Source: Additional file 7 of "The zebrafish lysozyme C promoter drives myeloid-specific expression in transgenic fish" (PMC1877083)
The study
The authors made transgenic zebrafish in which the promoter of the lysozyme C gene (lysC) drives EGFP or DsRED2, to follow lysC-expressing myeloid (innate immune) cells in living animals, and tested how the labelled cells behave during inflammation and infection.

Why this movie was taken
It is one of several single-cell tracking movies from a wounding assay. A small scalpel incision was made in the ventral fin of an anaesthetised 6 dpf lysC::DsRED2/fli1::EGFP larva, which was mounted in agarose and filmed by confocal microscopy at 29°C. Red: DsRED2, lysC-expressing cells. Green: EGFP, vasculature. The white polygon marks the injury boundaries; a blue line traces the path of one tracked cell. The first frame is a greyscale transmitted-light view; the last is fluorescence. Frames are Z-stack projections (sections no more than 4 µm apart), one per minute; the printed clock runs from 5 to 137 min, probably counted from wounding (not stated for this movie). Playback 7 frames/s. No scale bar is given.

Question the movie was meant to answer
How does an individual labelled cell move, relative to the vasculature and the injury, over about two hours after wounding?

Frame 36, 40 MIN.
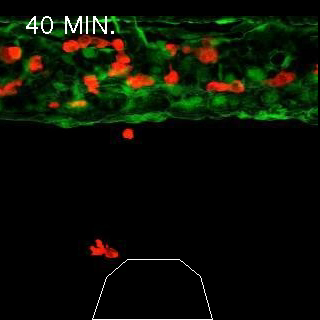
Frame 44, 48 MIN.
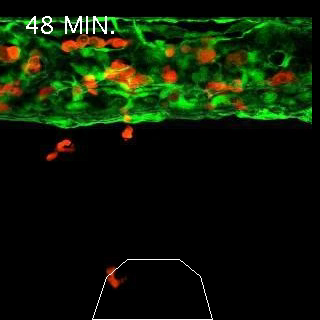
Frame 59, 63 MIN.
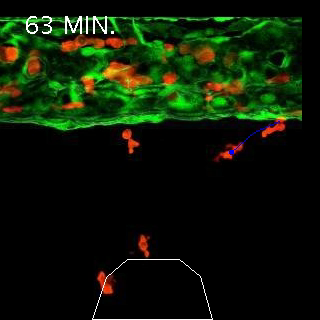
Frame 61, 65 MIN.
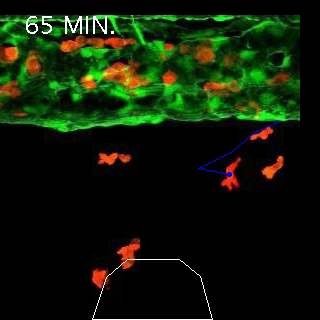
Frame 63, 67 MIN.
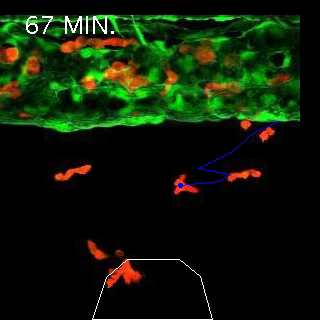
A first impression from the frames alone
Recruits converge on the flank occupied by the first cell rather than on the nearest wound edge. Seen: the first DsRED2 cell reaches the wound at about 30-31 min and patrols one shoulder. The second arrival runs to it and nearly touches it at 61 min. The tracked cell starts on the other side, travels obliquely past the nearer shoulder and enters at the occupied corner at 72-73 min; its follower takes much the same line. The deep centre and opposite side stay nearly empty until the tracked cell's excursion at 95-97 min. Known: in other zebrafish and mouse wounds, pioneer neutrophils can seed swarms by releasing secondary attractants. Inference: the target may be the earlier cells, or something at that corner, rather than the wound outline as a whole. A stronger damage focus there or the geometry of the tissue would give the same pattern.

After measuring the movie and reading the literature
Immune cells favour one side of a wound
In one wounded zebrafish larva the labelled immune cells gathered on one side of the drawn wound outline, where the tissue also looked more disrupted and spread beyond the outline, and the second cell reached that side while the first was elsewhere, but what drew them there was not tested.

What drew the cells was not tested and cannot be tested with this movie. It shows one larva, and five approach tracks could be linked by hand.

The gathering itself is real. Until frame 67 at least 99% of the red area in and around the outline lies left of its midline, and it stays above 80% to the end. Four of five tracks end on or just above the left half; one stops at the middle of the top edge. Three of five, all from the right, pass the nearer edge; the two from the left fit the nearest edge equally or better.

The idea that later cells follow the first one loses its main example. Frame by frame, the second cell reaches the flank at 57-58 min while the first is about 50 px from it. The second cell's last three steps point 66-98 degrees away from the first, although its earlier three had pointed at it. The near-touch at 61 min is the first cell coming back. The first cell stays motile, unlike the rounded pioneer of a described swarm, and enters from the lower edge of the picture, so it need not be the first in the wound.

Uneven tissue is a simpler reading. At 5 min pleating is already stronger on the left, though the distant background differs the same way. Fig. 5C, evidently the same larva, shows disrupted tissue extending left of the outline at 45 and 60 min and further at 75-90 min, judged by eye. The outline was never redrawn, so the flank was wound by the time most cells came. Several measurements go against this reading or do not help: texture in the lower wound is stronger on the right, folds radiate on both sides at 15-30 min, some tracks fit the top middle or the centre as well or better, and a fixed left shoulder fits no better than the cells already present in three of five tracks. I put the tissue explanation at about 50%.

Red fluorescence is incomplete. Focus shifts abruptly three times, and transmitted light at 45 min shows crawling cell-like bodies that red barely shows or misses.

The two other wound movies are the same recording, so nothing can be repeated. The paper shows the pattern in Figs 5C and 6 without discussing it. Clustering at damaged tissue, also in ventral-fin wounds, and transient clusters are known. Attraction among later cells is not excluded, but nothing here requires it.

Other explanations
(1) Recruitment by the first arrival or by cells already there, about 12%. For: 3 of 5 tracks pass the nearer edge towards the occupied corner; cell 2's first 3 of 6 steps point at cell 1; cells pack together at about 66-94 min. Against: cell 2's last 3 steps do not point at cell 1, which had left; cell 1 stays motile; present-cell targets fit no better than a fixed place by more than 1 degree in any of 5 tracks; 1 of 5 stops elsewhere; the group thins by 137 min.
(2) Framing, about 20%: only the top of the wound is in view, so the true centre or worst point may lie below or to the left. For: the first cell enters from the lower left edge. Against: nothing direct.
(3) Routes: folds or exit points guide the paths, about 13%. For: follower and tracked cell share a line; folds are denser on the left. Against: paths cannot be matched to folds after frame 1.
(4) Detection bias from focus or tilt as the whole cause, about 5%. For: at 45 min in Fig. 5C two crawling cell-like bodies show in transmitted light and not, or barely, in red. Against: the bias survives three focus changes and red cells are seen on the right.

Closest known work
Nearest: PMC8298094 (opened), zebrafish tail-fin wounds: swarms grow towards one pioneer neutrophil that first becomes rounded and non-motile; persistent clusters in 50% of larvae, transient in 14%, none in 36%. Same: convergence on one place along a wound, short-lived clusters. Differs: here the first visible cell stays motile and leaves, and cell type is not settled. PMC7372224 (opened): contact with necrotic tissue triggers calcium and LTB4 signals in clustering neutrophils, including at mechanical ventral-fin wounds, with weaker and more variable clustering. Same wound site; differs in having signalling reporters. PMC7604347, PMC7917198, PMC3413999: abstract openings only. Left as new: nothing beyond one more example with an outdated wound outline.

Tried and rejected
Heading test against seven targets: rejects nearest edge and right shoulder for the 3 right-side tracks; cannot separate fixed shoulder from cells present. Swapped identity at frames 51-52: rejected by cost and images. S8, S9 as replicates: rejected, same footage. A simple left hot spot inside the wound: contradicted in the lower half. Shuffled null: not run, 5 tracks in 1 larva are too few.

